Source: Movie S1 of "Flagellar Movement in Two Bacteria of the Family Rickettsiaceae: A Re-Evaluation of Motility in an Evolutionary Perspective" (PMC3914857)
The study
The authors characterise bacteria of the family Rickettsiaceae living inside freshwater and brackish-water ciliates, using live light microscopy, electron and atomic force microscopy, 16S rRNA gene sequencing and fluorescence in situ hybridisation.

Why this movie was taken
It is part of the live observations of symbionts in their host. The host is Paramecium multimicronucleatum, population PS23 (polyclonal, from a freshwater pond at the Serchio River, Italy). The region of interest is the host macronucleus, where the symbionts of this population are mainly found; they are short rods, up to 2.6 µm long and 1.3 µm wide. According to the methods, live observations used differential interference contrast (40–1250×). No stain or fluorescent marker is mentioned, so the colours do not report any molecule. Single panel, 117 frames; no clock or scale bar visible in the frames seen, and frame interval and magnification are not given. The paper does not say whether this cell is intact or compressed, and no structure is labelled.

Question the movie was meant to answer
What do the symbiotic bacteria do, if anything, inside the living host, and where are they within the nucleus?

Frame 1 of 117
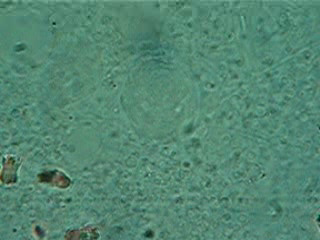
The system is a Paramecium cell carrying bacteria of the family Rickettsiaceae, which in this population live mainly in the macronucleus. That large polyploid nucleus carries out nearly all the host's gene expression, while small micronuclei keep the germline. A bacterium there must cross the nuclear envelope and live among chromatin bodies and nucleoli, sheltered from digestion in food vacuoles and close to nuclear metabolites. The movie asks whether these short rods move by themselves and, if so, where. Random jostling or cytoplasmic streaming would carry neighbouring particles too, whereas self-propulsion would take individual rods along independent paths.

At the start, the host's interior is densely granular, with many small vesicles and particles, probably including mitochondria and storage granules. The dark, refractile bodies toward one edge are probably crystals or undigested food residues, far too irregular to be symbionts. A rounded, finely textured compartment with a thin boundary lies near the centre. It could be part of the macronucleus, but faint lines running outward nearby leave a contractile vacuole with collecting canals possible. Smoother patches may be other vacuoles or thinned cytoplasm. I cannot confidently tell rods from host granules here, and a single frame cannot show motility or whether the cell is healthy.

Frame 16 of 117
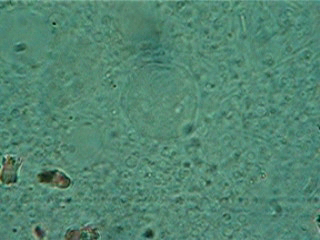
Rod-like bodies travel around the inside of the compartment's edge, as self-propelled symbionts would. Several short dark rods are present at once, and each moves roughly one body length per frame while holding its course. One can be followed from the upper shoulder, across the flank near the bright spot and down toward the dark body on the rim (about frames 6 to 18). Most rods travel that way round, a few travel against them at similar speed, and fluid flow or a drifting boundary could not carry them both ways at once.

The rest of the host holds its position: crystals and larger granules stay put and cytoplasmic streaming is not evident, so the cell is probably immobilised or flattened, or the clip is short. The compartment keeps its size. If its longest rods are the 2.6 µm reported, it is about 25 µm across, plausible for a macronucleus (about 55 × 20 µm in this species, PMC9143557), but its identity is not proven.

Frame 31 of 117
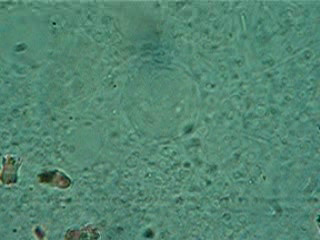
Individual bacteria keep circling in both directions within the compartment's margin, and they pass one another. One rod passes the dark rim body and runs along the lower margin. Near frame 24 it meets a rod coming the other way, and afterwards rods continue outward on both sides. A second rod comes over the upper shoulder toward the flank near the bright spot, while a slower body moves down the opposite flank against the majority. A ripple in the membrane would hardly give separate, rod-sized bodies with different speeds and directions, so active swimming is the better reading.

The movement is confined to a band about one rod length wide, just inside the pale outer line, so the rods lie along the wall as they move. The core shows no travelling rods, probably because its contents are too dense. The layer could be the nucleoplasm just beneath the envelope or the space between the two envelope membranes, if this is the macronucleus. The bright inner spot, the rim body and the neighbouring granules stay put.

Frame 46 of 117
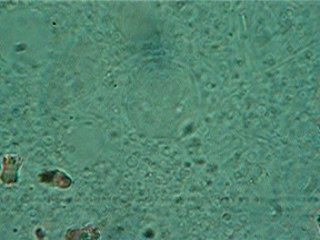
Bacteria continue to swim along the compartment's wall, and several now run close together. Near frames 36 and 37 rods bunch into one dark body on the flank near the bright spot, while another dark rod climbs the opposite flank. That rod then meets one descending from the arc beneath the stacked bars. From about frame 39 a long curved stroke forms past the dark rim body. It is longer than a single stubby symbiont and is probably several rods in file or overlapping, since separate rods lead into and out of this part of the rim.

The speed, about one body length per frame, is shared by most rods, whereas granules just outside the rim go nowhere. Flagella are a plausible motor: in another strain of this host a flagellated member of the family moves inside the macronucleus (PMC7183750). Flagella alone would not prove it, because related *Lyticum* symbionts carry many yet do not move in their host's cytoplasm (PMC3837311). No motor is visible here, and no rod crosses the core.

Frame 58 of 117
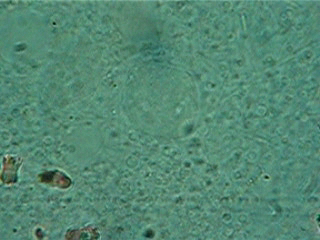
Bacteria in the margin move at different speeds, as independently swimming cells would. A long dark body, probably two rods in file, passes the dark rim body and advances steadily along the lower margin until about frame 56, somewhat slower than most. Ahead of it another rod keeps the usual pace from the lower margin up the far flank. Beneath the stacked bars a stout dark body creeps forward at about a third of that pace between frames 47 and 53, then speeds up over the shoulder. Rods coming the other way overlap it there, so its slowing may be partly apparent, or the oncoming cells may hold it up.

Opposing rods continue to pass along the arc and both flanks, so the layer is shared traffic, not a rotating fluid. The interior stays quiet, with its bright spot fixed, although faint short strokes appear just inward of the arc while the rods are bunched there. Out in the cytoplasm, one small particle flickers and shifts only slightly, as Brownian motion would produce.

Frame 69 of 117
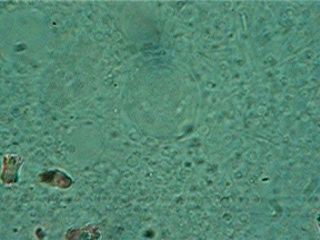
Bacteria go on circulating in the margin, mostly in the majority direction, while one conspicuous rod swims against it. From about frame 64 this stout rod moves along the lower margin toward the fixed dark body, and by frame 69 it lies just short of that body. At frames 67 to 69 another dark rod sits at the upper shoulder, so several bacteria are active together. The bunch of strokes on the flank near the bright spot early in the interval likewise breaks into separate rods moving down past the rim body. These opposing paths within one narrow layer are hard to explain by a flexing membrane or a change of focus.

Out in the cytoplasm, the flickering particle changes from a dot to a short rod, similar in size to the rods at the rim, while hardly travelling. It is probably an elongated body tumbling from end-on to side-on; whether it is a bacterium or a small crystal is unclear. Its steps are about ten times smaller than those of the rim rods, which shows what passive jostling looks like here.

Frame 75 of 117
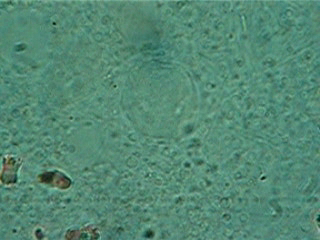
One bacterium swims against the main traffic from the lower margin up the flank near the bright spot. The stout rod beside the fixed dark body moves past it, about one body length per frame, and leaves the dark body compact and in place, so the two are separate objects. Meanwhile a rod from the upper shoulder descends the same flank. They meet around frames 73 and 74 near the bright spot, and dark rods then lie on both sides of the meeting place. In this interval the countercurrent is briefly the stronger signal around the rim.

The long dark line at the shoulder and flank is therefore best read as several rods following or passing one another, not as one long cell. Passing within a layer about one rod length wide suggests that the bacteria slip over or beside each other under the wall. The interior stays quiet, and the cytoplasmic particle mainly tilts in place.

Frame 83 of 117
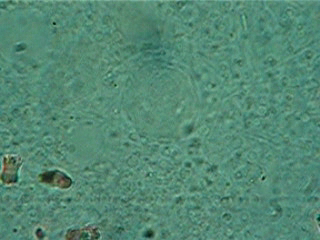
The bacteria in the compartment's margin stay as active as before, and the majority direction takes over again. Rods run over the upper shoulder and down toward the bright-spot flank, and others pass along the lower margin, where by frame 83 three lie nearly end to end as they move toward the far flank. The long dark line seen on the upper flank breaks up because the rods that formed it move on, while new ones follow from the arc. Bacteria in file can thus look like a continuous edge in any single view.

The inner spot, dark rim body and crystals hold their places and the nearby granules keep their sharpness, so neither streaming nor a focus shift accounts for the changes. The cytoplasmic particle shortens again almost in place, as passive tumbling would produce. The compartment keeps its size over a clip of unknown duration, so lack of filling alone cannot exclude a contractile vacuole.

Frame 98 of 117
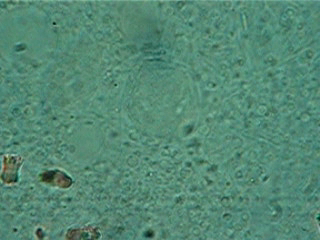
Bacteria still travel along the margin, though rather fewer strong rods pass from about frame 89 on. One dark rod makes a long, clear run from the far flank under the stacked bars and over the upper shoulder (about frames 84 to 94), several body lengths of steady progress along the wall. Almost all trackable movement goes in the majority direction. At the far flank, rods coming up from the lower margin bunch and stop near frame 88, and a fainter one then moves back the way they came. It may be one cell turning round, or another emerging from the bunch.

The quieter rim with its double-looking edge probably reflects fewer rods in view, since granules and crystals stay equally sharp and a general focus change is not evident. The stacked bars drift only with the specimen, so they are stationary host structure. The cytoplasmic particle fades, darkens and ends as a paler short rod almost in place, again consistent with passive tumbling. The compartment's diameter does not change.

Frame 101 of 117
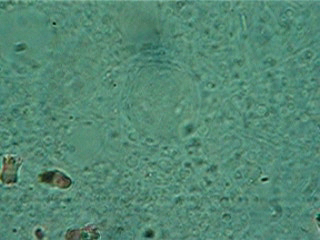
Even in this short interval bacteria advance along the margin. A dark rod moves from the lower margin up toward the far flank, another starts down the flank near the bright spot, and a third stroke on the lower margin edges the opposite way. One body on the far flank hardly moves, so some cells pause or are held while others pass.

The cytoplasm shows what passive movement looks like beside this. Its rod-like particle darkens and swings from an oblique to a nearly level position over successive frames without travelling, as expected of Brownian rotation in a fluid pocket, and it could be a crystal or a bacterium outside the compartment. The bright inner spot and dark rim body keep their places. Crystals and compartment together shift very slightly, which is probably drift of the whole specimen rather than streaming.

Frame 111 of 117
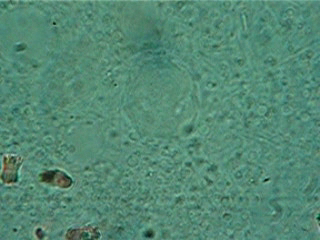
A bacterium beneath the arc appears to stop and turn round, the clearest sign here of self-propulsion. A single dark rod moves back along the arc against the majority direction, comes to rest near the far shoulder at frames 106 and 107, then sets off the other way at full pace. It can be followed under the stacked bars to the end of the interval. Neither streaming nor passive jostling would send one body back along its own path like this, and a ripple would not be expected to.

On the flank near the bright spot, rods moving down from the shoulder meet others coming up from the lower margin. By frames 109 and 110 they overlap there as one long dark line just inside the pale outer line, which explains why it looks too long for one symbiont. Opposing traffic is about as strong as the majority flow in this interval. The dark rim body, bright spot and crystals hold their places, and the cytoplasmic particle, nearly level at first, tips oblique in place.

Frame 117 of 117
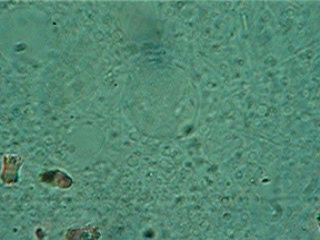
Bacteria are still swimming in the margin when the clip ends, and the main movement runs from the arc over the shoulder and from the bright-spot flank toward the dark rim body. The rod that had turned round continues beneath the arc, now close behind another, and reaches the upper shoulder by about frame 116. A second rod moves down the flank near the bright spot and arrives beside the dark rim body by frame 117, which is why the rim darkens there. One body lies slightly inward of the layer near the bright spot and hardly moves, so not every cell is swimming freely.

The core and crystals stay put, and the cytoplasmic particle only tilts in place. The movie therefore shows rod-sized bodies moving under their own power along the compartment's wall. They match the symbionts in shape, and the compartment is plausibly the macronucleus, but no dye confirms either identity. Whether they swim in the nucleoplasm beneath the envelope or between its two membranes cannot be told.

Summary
The host *Paramecium* shelters its symbionts mainly in the macronucleus. This movie shows a rounded compartment, plausibly that nucleus, around whose edge rod-sized bodies swim from the first frames to the last. Roughly seven are visible in a typical frame. Most go one way, from the arc beneath the stacked bars past the bright-spot flank and the dark rim body, then along the lower margin to the far flank. A minority go the other way. The usual pace is about one body length per frame, or a lap in about 45 frames. Rods meet near frame 24; one runs against the traffic at 64 to 75 and meets another near 74; several bunch up under the arc at 47 to 53; and one appears to stop and turn round at 106 and 107. Fewer strong rods pass between about 89 and 100. The core, crystals and granules hardly move, streaming is not evident, and a cytoplasmic particle only tumbles and jitters.

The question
The movie answers it largely: the rods move actively, and they do so along the compartment's periphery. Movement both ways at once rules out carriage by a single flow, and sustained courses rule out jostling. The apparent turn, different speeds and meetings of separate rods fit swimming far better than a membrane ripple or refocusing. The movement is confined to a layer about one rod length wide, just inside the pale outer boundary, and no rod crosses the core. Two points stay open. No dye shows that the compartment is the macronucleus, although its size (about 25 µm if the longest rods are 2.6 µm) and steady diameter fit. Light microscopy also cannot say whether the layer is nucleoplasm or the space between the envelope's membranes. Without a frame interval, speed per second is unknown. The propulsion is not seen, but in another strain of this host a flagellated member of the family moves among chromatin bodies in the macronucleus (PMC7183750).

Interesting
1. Rods keep to the wall. Dense chromatin probably excludes them from the core, or they may lie inside the envelope. Confidence in the layer is high, in its cause low. In the companion movie of a crushed cell from this population, rods move through the interior of a much larger nucleus, which fits loss of packing. Electron microscopy of intact nuclei, or fast focal stacks with a DNA dye, would separate the two.

2. Traffic is biased one way, yet rods meet and sometimes reverse. Curved swimming along a wall could set the bias, or each cell may simply keep its course until it is blocked. Confidence in the bias is high for this focal plane, in its cause low. Timed recordings at several depths would show whether the bias reverses on the far side of the nucleus.

3. A rod-like particle in the cytoplasm, similar in size to the rim rods, turns and jitters without sustained travel (clearest from frame 58). The motion is probably Brownian. It could be a crystal or a symbiont outside the nucleus; FISH on the same cell or polarised light would tell.

